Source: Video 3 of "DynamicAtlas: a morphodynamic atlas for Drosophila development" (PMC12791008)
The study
The authors collect live and fixed light-sheet recordings of whole Drosophila melanogaster embryos, wild type and mutant, align them in space and time, and measure how tissue moves over the embryo surface. Tissue velocity is mostly measured by particle image velocimetry (PIV), which follows small image windows rather than single cells.

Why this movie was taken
It is a control for PIV, in which individual cells are tracked in one live wild-type embryo during early development. The membrane marker CAAX-mCherry (grey) outlines cells. Coloured dots mark tracked cells (about 6,000 were tracked); colours only help tell neighbours apart and report no biological signal. It is the same recording as Video 2, with dots added. The single panel is the whole embryo surface unrolled into a flat map: anterior left, posterior right, dorsal along the middle, ventral at top and bottom edges. Shapes are distorted near the left and right edges (the poles). No clock or scale bar is printed; the frame interval for this movie is not stated.

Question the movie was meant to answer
How do individual cells move across the embryo surface, where and when, and does this agree with the motion measured by PIV?

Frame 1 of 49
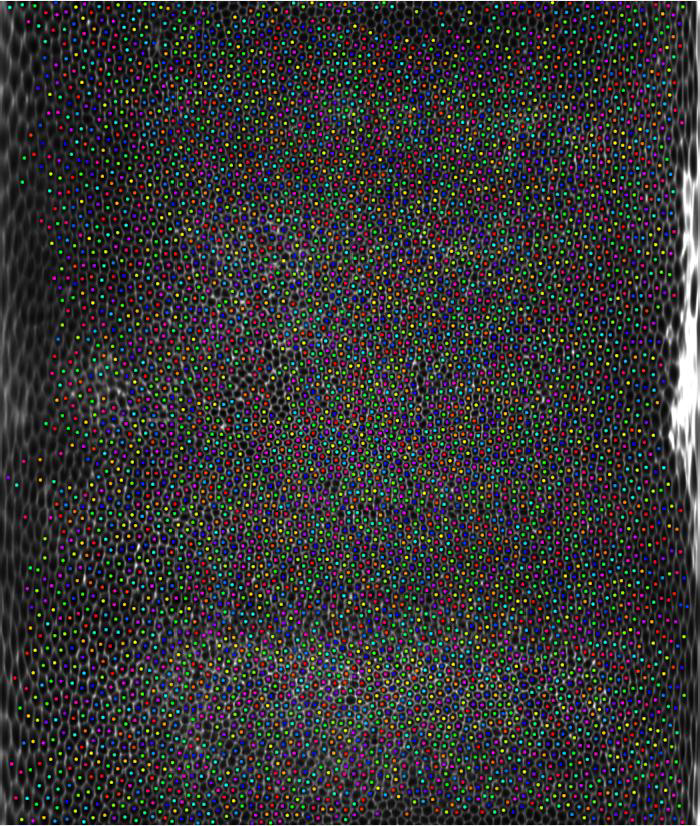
The embryo is a single epithelial sheet wrapped around yolk: about 6,000 columnar cells, made when membrane grew down between the nuclei of a syncytium. Here CAAX-mCherry outlines a fine, nearly regular honeycomb over most of the surface, with no cephalic furrow, ventral furrow or posterior pocket. That places the embryo at the cellular blastoderm, late in or just after cellularization; surface outlines alone cannot show whether the cells have closed basally. The intensely labelled mass at the posterior pole, lying mostly on the dorsal side, is probably the pole cells, the germline precursors, which sit outside the sheet. Cells look stretched at both poles mainly because the map distorts them.

In other work, anterior-posterior and dorsal-ventral patterning genes set where myosin II contracts. Ventral cells constrict apically and fold inward as mesoderm, the posterior endoderm invaginates, and lateral cells exchange neighbours so that the germband narrows and extends around the posterior end onto the dorsal side. Because the cells adhere to one another, each local contraction pulls on distant tissue.

Tracking asks how individual cells travel in these flows, and whether PIV captures the same motion. For now the sheet appears uniform, a baseline before any large-scale movement is evident.

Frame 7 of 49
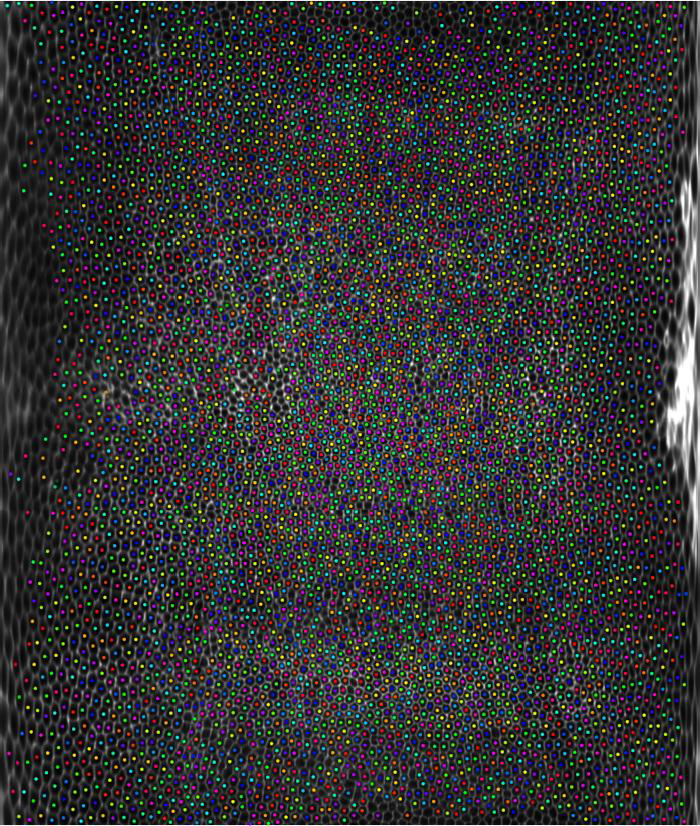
The blastoderm still behaves as one cohesive sheet: tracked cells keep their neighbours, and no cephalic or ventral furrow is visible. It is not quite still, however. Lateral cells on both flanks creep toward the dorsal midline, by about a quarter of a cell diameter over these six frames. In other embryos a flow in this direction precedes the ventral furrow, with the dorsal side as its sink and basal myosin stronger dorsally than ventrally (PMC5843464). Myosin is not imaged here, so that cause is only probable.

On the dorsal posterior surface, a patch of cells ahead of the pole cells gains brighter, more irregular CAAX-mCherry outlines. These cells may be packing closer or changing apical shape. However, a slight change in the height of the sheet relative to the mapped surface would also bring different membrane into view, so this is not proof of contraction.

Tracked cells bordering the pole-cell mass shift anteriorly by about half a cell diameter. In other embryos, pole cells ride on the posterior endoderm primordium as myosin contraction moves it dorsally. This could be the first hint of that movement or part of the same slow drift, and the map exaggerates motion here.

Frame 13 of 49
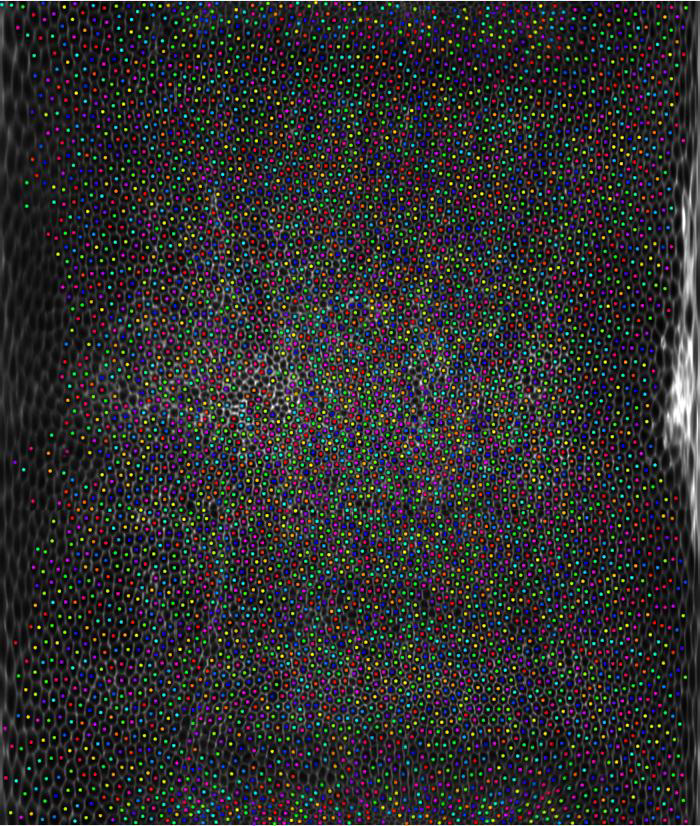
The ventral cells are starting to gather toward their midline, the first clear regional change in the sheet. By this frame, tracked cells crowd into a narrow strip along most of the ventral midline but not at the two ends, while cells just beside the strip are more widely spaced. This fits the onset of mesoderm invagination. In other embryos, Twist and Snail drive apical myosin pulses that shrink the cell tops and stretch attached neighbours. Myosin is not imaged here, and the map shows no open furrow yet.

About a third of the way back from the anterior pole, faint lines of brighter membrane run dorsoventrally on both flanks. They are probably cells beginning the cephalic furrow, though no fold is resolved.

The pole cells have not clearly advanced onto the dorsal side. Tracked cells just ahead of them drift anteriorly by only about another half cell diameter, no faster than before, so directed movement of the posterior endoderm is still not established. The patch of irregular outlines ahead of them dims along with the rest of the embryo but still stands out from the trunk, so it is a lasting feature of this tissue whose cause remains unclear.

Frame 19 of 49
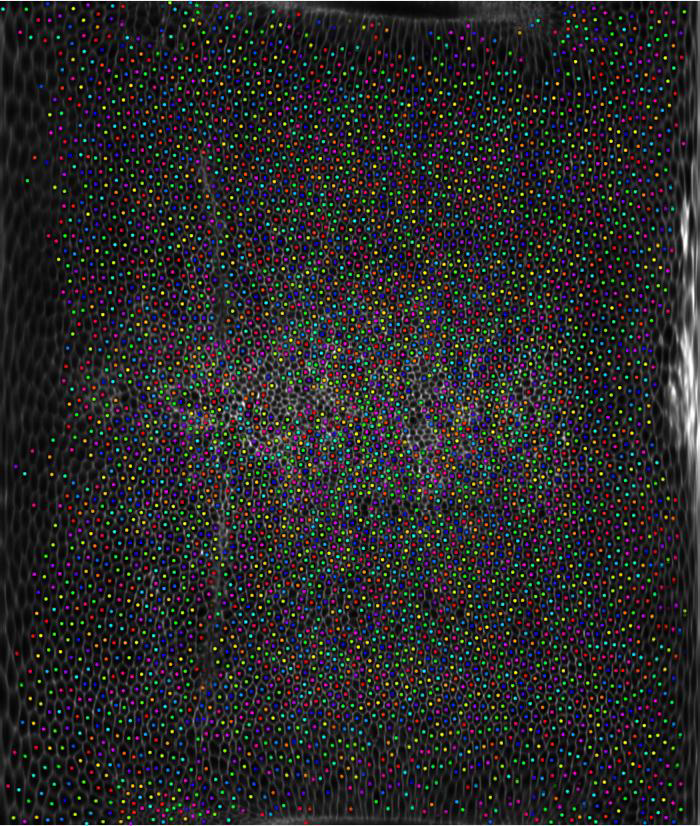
The presumptive mesoderm is now folding inward, so the earlier crowding was the lead-up to a true ventral furrow. The crowded ventral strip first blurs, then opens into a dark gap along the middle and posterior trunk as its cells drop below the mapped surface and their tracks disappear. Toward the anterior end, ventral cells remain crowded at the surface, so internalization is not simultaneous along the midline.

Cells flanking the furrow are drawn out toward it and more widely spaced, as expected if adherens junctions pass on the pull of the constricting mesoderm. Their stretching is probably largely passive. In other embryos, apical constriction is followed by shortening of the mesoderm cells, which drives the fold inward; this surface view cannot show that step.

The cephalic furrow has sharpened into a narrow, continuous line on each flank, supporting the earlier identification, but it remains shallow. The pole cells have not clearly moved dorsally, so germband extension is not yet evident.

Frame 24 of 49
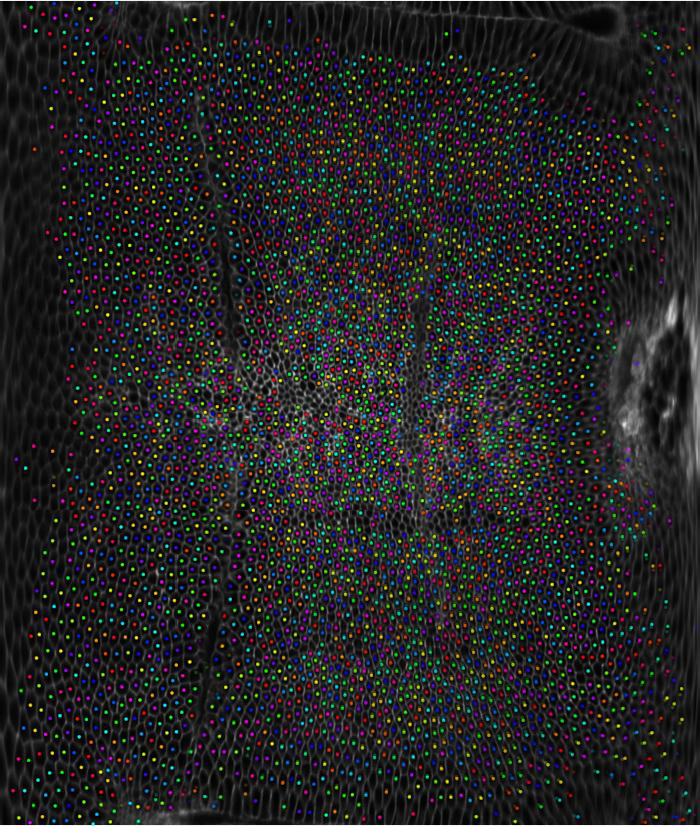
The posterior endoderm is now swinging onto the dorsal side and beginning to sink in. It carries the pole cells forward, slowly at first and then faster, and a strongly labelled rim now borders a dark hollow around them. This fits posterior midgut invagination, driven in other embryos by apical myosin under Fog signalling.

Ventrally, the mesoderm has largely internalized: the flanking ectoderm meets in a thin midline seam, leaving a teardrop-shaped opening at its posterior end. At the same time, lateral trunk cells on both flanks begin to stream toward the ventral side, speeding up from about a quarter to nearly a full cell diameter per frame, and cells nearer the posterior pole turn in paired whorls. In other embryos germband extension has this pattern, with ventral convergence and vortices (PMC5843464). The flow does not stop when the furrow closes, so germband extension is starting, but lateral cells have so far kept almost all their contacts.

The cephalic furrow has deepened into a dark trench on both flanks. A new transverse fold also crosses the dorsal trunk behind it, probably a dorsal transverse fold. In other work these folds start as adherens junctions shift basally, without needing actomyosin activity (PMC11234378); compression from the advancing posterior tissue could contribute, but this movie cannot separate the two.

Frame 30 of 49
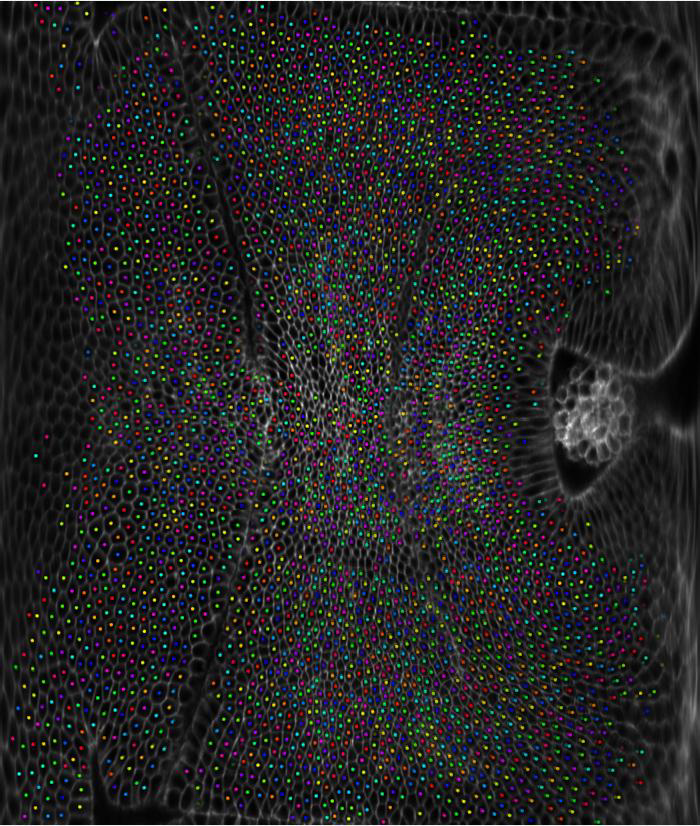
Germband extension is now clearly under way: lateral trunk tissue streams ventrally and then posteriorly around the pole, while the posterior endoderm pocket advances steadily along the dorsal side. Local groups of tracked lateral cells have lengthened by about a fifth along the body axis since frame 24. Some now change neighbours: about 4% of contacts separate, against about 1% or less in each earlier interval, mostly between cells lined up along the anterior-posterior axis, and about nine in ten new contacts join dorsal and ventral neighbours. This is the geometry of the myosin-driven intercalation known from other embryos, although myosin is not seen here and exchanges explain only part of the lengthening. Dorsal trunk tissue does the reverse, shortening between the cephalic furrow and the approaching pocket as it widens around the embryo.

The pocket carries the pole cells with it, gathered into a rounded cluster in its dark cavity. Ectoderm cells at its front edge are drawn out toward the rim, as expected if the invaginating endoderm pulls on attached neighbours.

At the front end of the ventral furrow, ahead of the cephalic furrow, the last crowded cells sink and leave a T-shaped hollow, probably the anterior midgut primordium going in. The furrow's posterior opening slides to the pole, and a dark gap then appears behind the pocket, probably the same opening carried around. The cephalic furrow tilts, its dorsal part shifting posteriorly, and the dorsal transverse fold bends and becomes less distinct dorsally.

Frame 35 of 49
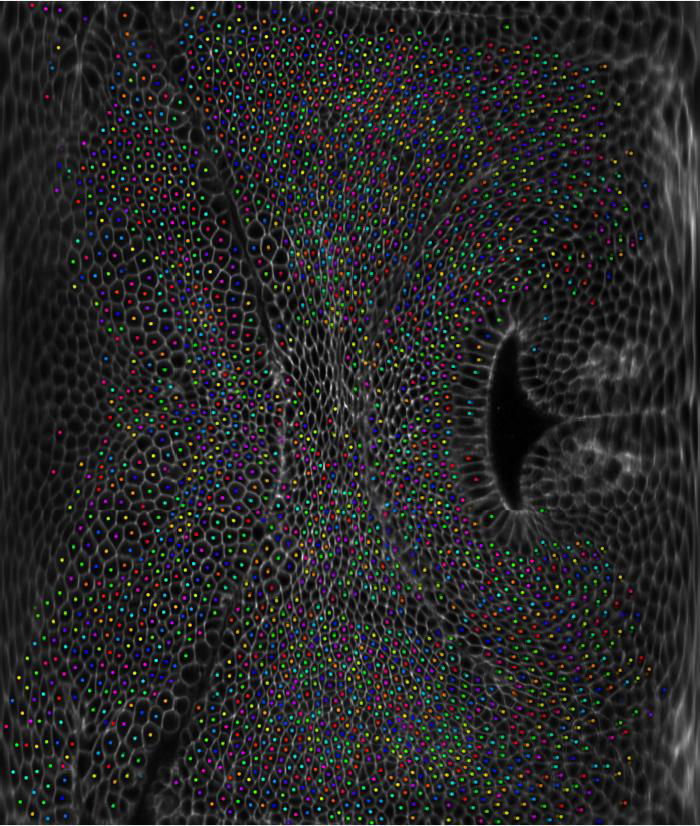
The posterior midgut has taken the germline below the embryo's surface. Pole cells quickly vanish from the pocket's mouth, first a few and then all, probably because the endoderm deepens with them inside; this surface map cannot follow them further. The empty mouth keeps advancing steadily along the dorsal side, becoming a crescent that is wider across the midline. Ectoderm cells at its front rim remain drawn out toward it.

Behind the pocket, the dark gap closes into a thin midline seam as ectoderm rounds the pole, supporting its identity as the ventral furrow's opening. The T-shaped hollow at the furrow's anterior end also shrinks until only the cephalic furrow crosses the ventral midline there. Flanking cells lie in curved rows around the crescent's ends, as expected where posteriorly moving germband turns forward onto the dorsal side. Lateral trunk cells continue to exchange contacts, most new ones joining dorsal to ventral neighbours.

The dorsal trunk is squeezed narrower between the cephalic furrow and the dorsal transverse fold, which persists as an arc. In the head, mirrored patches of cells on the two sides, some of them just ahead of the cephalic furrow, become larger and rounder. In other embryos mirrored mitotic domains occupy these places (PMC9262390), so these cells are probably entering mitosis, though no divisions are resolved.

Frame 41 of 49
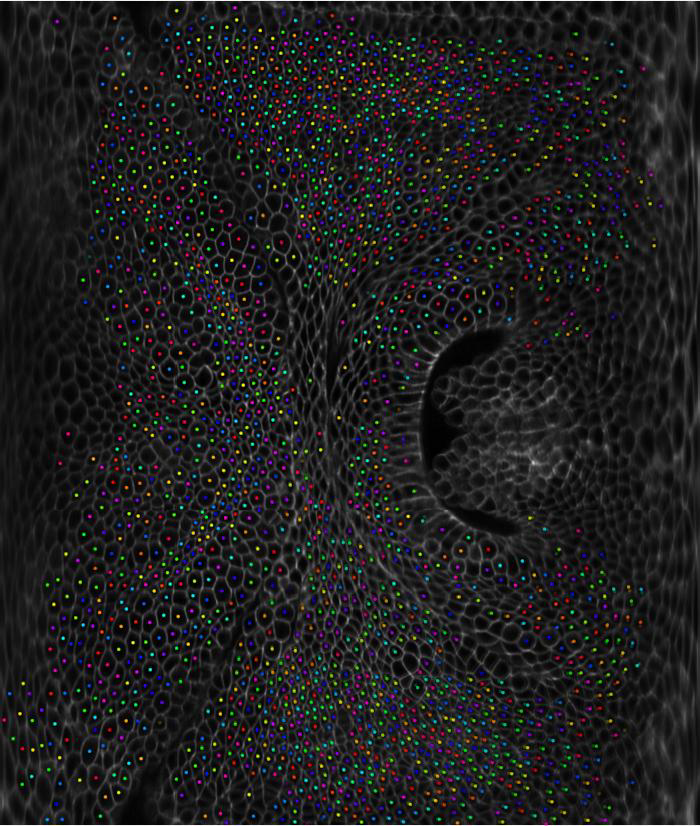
Germband extension continues at a nearly steady pace, carrying the posterior midgut's mouth farther forward along the dorsal side. Ectoderm behind the mouth bulges into it as two lobes that draw together across the midline, while its ends sweep backward, so the opening becomes a thin C. The midline seam behind it progressively fades, consistent with continued closure of the ventral furrow, although changing depth relative to the mapped surface could also hide it.

Ahead of the pocket, dorsal trunk cells are squeezed into a narrow band and elongated across the midline. The dorsal transverse fold sharpens into a dark slit there, probably because the compressed tissue buckles more deeply.

The first divisions are now visible in the head: cells in the rounded patches pinch into peanut shapes and then into pairs of smaller cells. In the trunk, matching clusters on both flanks of the mouth become large and rounded, as do cells in the two lobes and lateral cells near the dorsal fold. In other embryos, cycle-14 cells divide in stereotyped domains set by String (PMC9262390), so the trunk clusters are probably mitotic domains too; no cleavage is resolved there yet, and stretching could enlarge some cells.

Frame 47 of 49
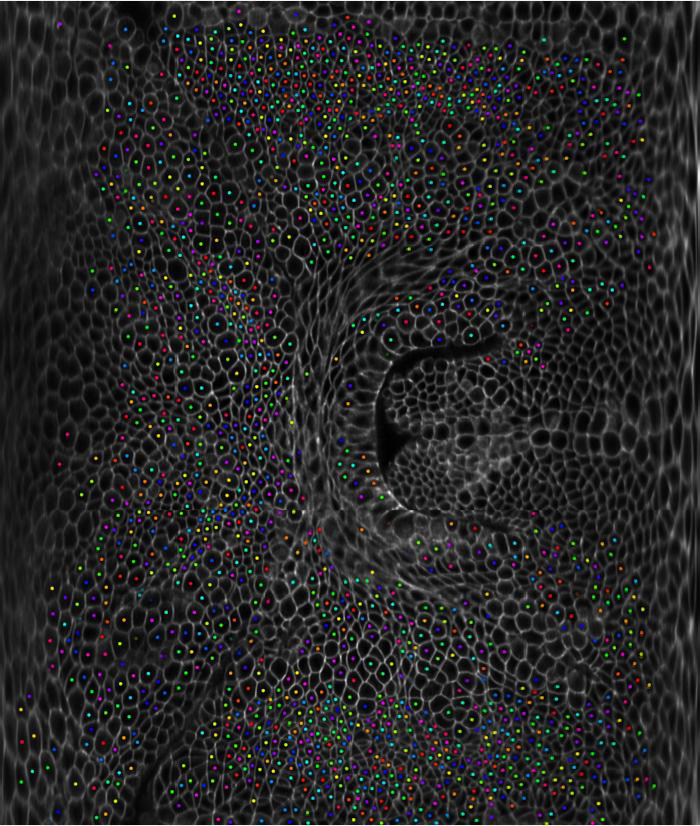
The germband is still extending, but postblastoderm mitosis now reshapes it too. Cells in the two lobes behind the mouth divide first: their large round cells give way to cells of about half the area, one lobe slightly ahead of the other. Cells flanking the mouth meanwhile go on swelling, and only then begin to be replaced by smaller ones, with many still round at the end. This supports the mitotic domains proposed earlier and shows that they are staggered. Rounding spreads through the lateral ectoderm on both flanks while ventral cells stay small and crowded. A row of large round cells also appears along the midline behind the mouth. These are probably mesectoderm, the cells brought together when the ventral furrow closed, entering their own mitotic domain.

The mouth slows to about half its earlier speed. One side arm narrows to a seam while the other stays open. Ahead of it, dorsal cells become thin spindles curving around the pocket, and the dorsal slit fades as that fold flattens or leaves the mapped surface. These cells are probably amnioserosa, which in other embryos elongates through its own microtubule-based shape change, without dividing, and takes its horseshoe form from confinement by the germband (PMC11234378). Few tracks persist there, so comparison with PIV is weakest in this tissue.

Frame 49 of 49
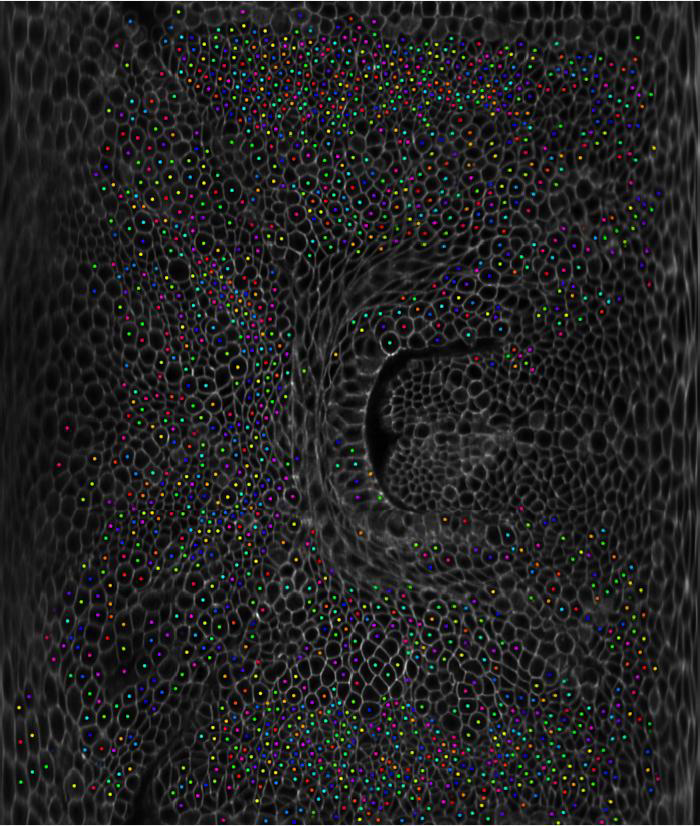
The midline cells behind the midgut mouth are mostly still large and round, so most of the presumptive mesectoderm appears to be rounded up rather than already divided. Only a few change: one peanut-shaped cell gives way to smaller cells within two frames, the clearest sign so far that this row is a mitotic domain. In other embryos, oriented divisions along this midline help the tissue elongate (PMC9262390). Division is staggered across the tissue: at the mouth's lateral corner, one strongly outlined ectoderm cell, already round, remains an undivided circle.

Germband extension continues, but only slowly. The mouth's front edge and the midline row creep forward together, and one side arm remains only a seam while the other stays open. The presumptive amnioserosa stays thin and curved ahead of the mouth.

The recording therefore ends with slow convergence and division overlapping. Divisions change cell shape and number without necessarily moving tissue far, so tracking can separate behaviours that PIV averages. The PIV field itself is not shown.

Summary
The embryo reshapes a continuous epithelium through local folding, convergence and division, with adhesion passing local forces to neighbouring cells. No frame interval is given, so times are frames. At frames 1–7 the cellular blastoderm kept its neighbours and crept only slightly, toward the dorsal side. By frame 13 ventral cells crowded toward their midline, and by 19 the presumptive mesoderm was folding inward while the cephalic furrow sharpened. From frame 20, lateral cells streamed ventrally; around 24 the posterior endoderm swung dorsally and began to sink, carrying the pole cells, and a dorsal transverse fold appeared. By frame 30 germband extension was under way, and the front end of the ventral furrow had opened into a T-shaped hollow, probably the anterior midgut. By 33–35 the pole cells had left the surface, probably inside the deepening midgut pocket. Through frame 41 the pocket's mouth kept moving anteriorly, compressing dorsal trunk tissue; by 47–49 it had slowed to about half. Cells rounded in patches from about frame 31 in the head, where they divided from about 39, and from about 38 in the trunk: the lobes behind the mouth divided first, its flanks later, and most midline cells were still round at the end. Presumptive amnioserosa cells became thin spindles. Myosin was not imaged.

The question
The movie answers much of this. It shows slow dorsal drift at frames 1–7, ventral convergence at 13–19, and then, from 20, lateral cells streaming ventrally and posteriorly in paired whorls while the posterior endoderm moves dorsally and anteriorly. Typical cell motion peaks around 24–37 and falls to about half by 47–49. Single trajectories can be followed: between frames 24 and 33 about a tenth of tracked lateral contacts were lost, nearly all between anterior-posterior neighbours, and new ones formed mainly between dorsal and ventral neighbours. No PIV field is displayed, but window matching on the undotted recording of this embryo (Video 2) agrees closely with the tracks during the main flows (correlation about 0.98–0.99 at frames 21–42) and less tightly when motion is very slow (about 0.8 at frames 1–6). That is not the authors' own PIV, and it is tested only where tracks survive: displayed tracks fall from about 5,700 to 1,550, leaving few where cells fold inward, at the poles, in the presumptive amnioserosa and in ectoderm behind the midgut mouth.

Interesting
First, trunk ectoderm divides in patches as extension slows (frames 41–49). Division might soften tissue or interrupt intercalation, or simply coincide with slowing. I am fairly confident of the division, but not of a causal link. Comparing extension in *string* mutants, which do not enter these divisions, would test it.

Second, presumptive amnioserosa cells become spindles curving around the midgut mouth (frames 47–49). In other embryos they elongate by their own activity but need confinement by the germband to align (PMC11234378); this movie cannot weigh the two. The shape change is clear, but identity is less certain. An amnioserosa marker, plus laser isolation of the tissue or blocked midgut invagination, would help.

Third, the mouth closes unevenly: by about frame 46 one side arm is only a seam while the other stays open, though at frame 41 both were open. This could be real left–right variability or slight embryo rotation relative to the map. My confidence in a biological asymmetry is low. Measuring arm closure in many aligned embryos, with rotation corrected, would test it.

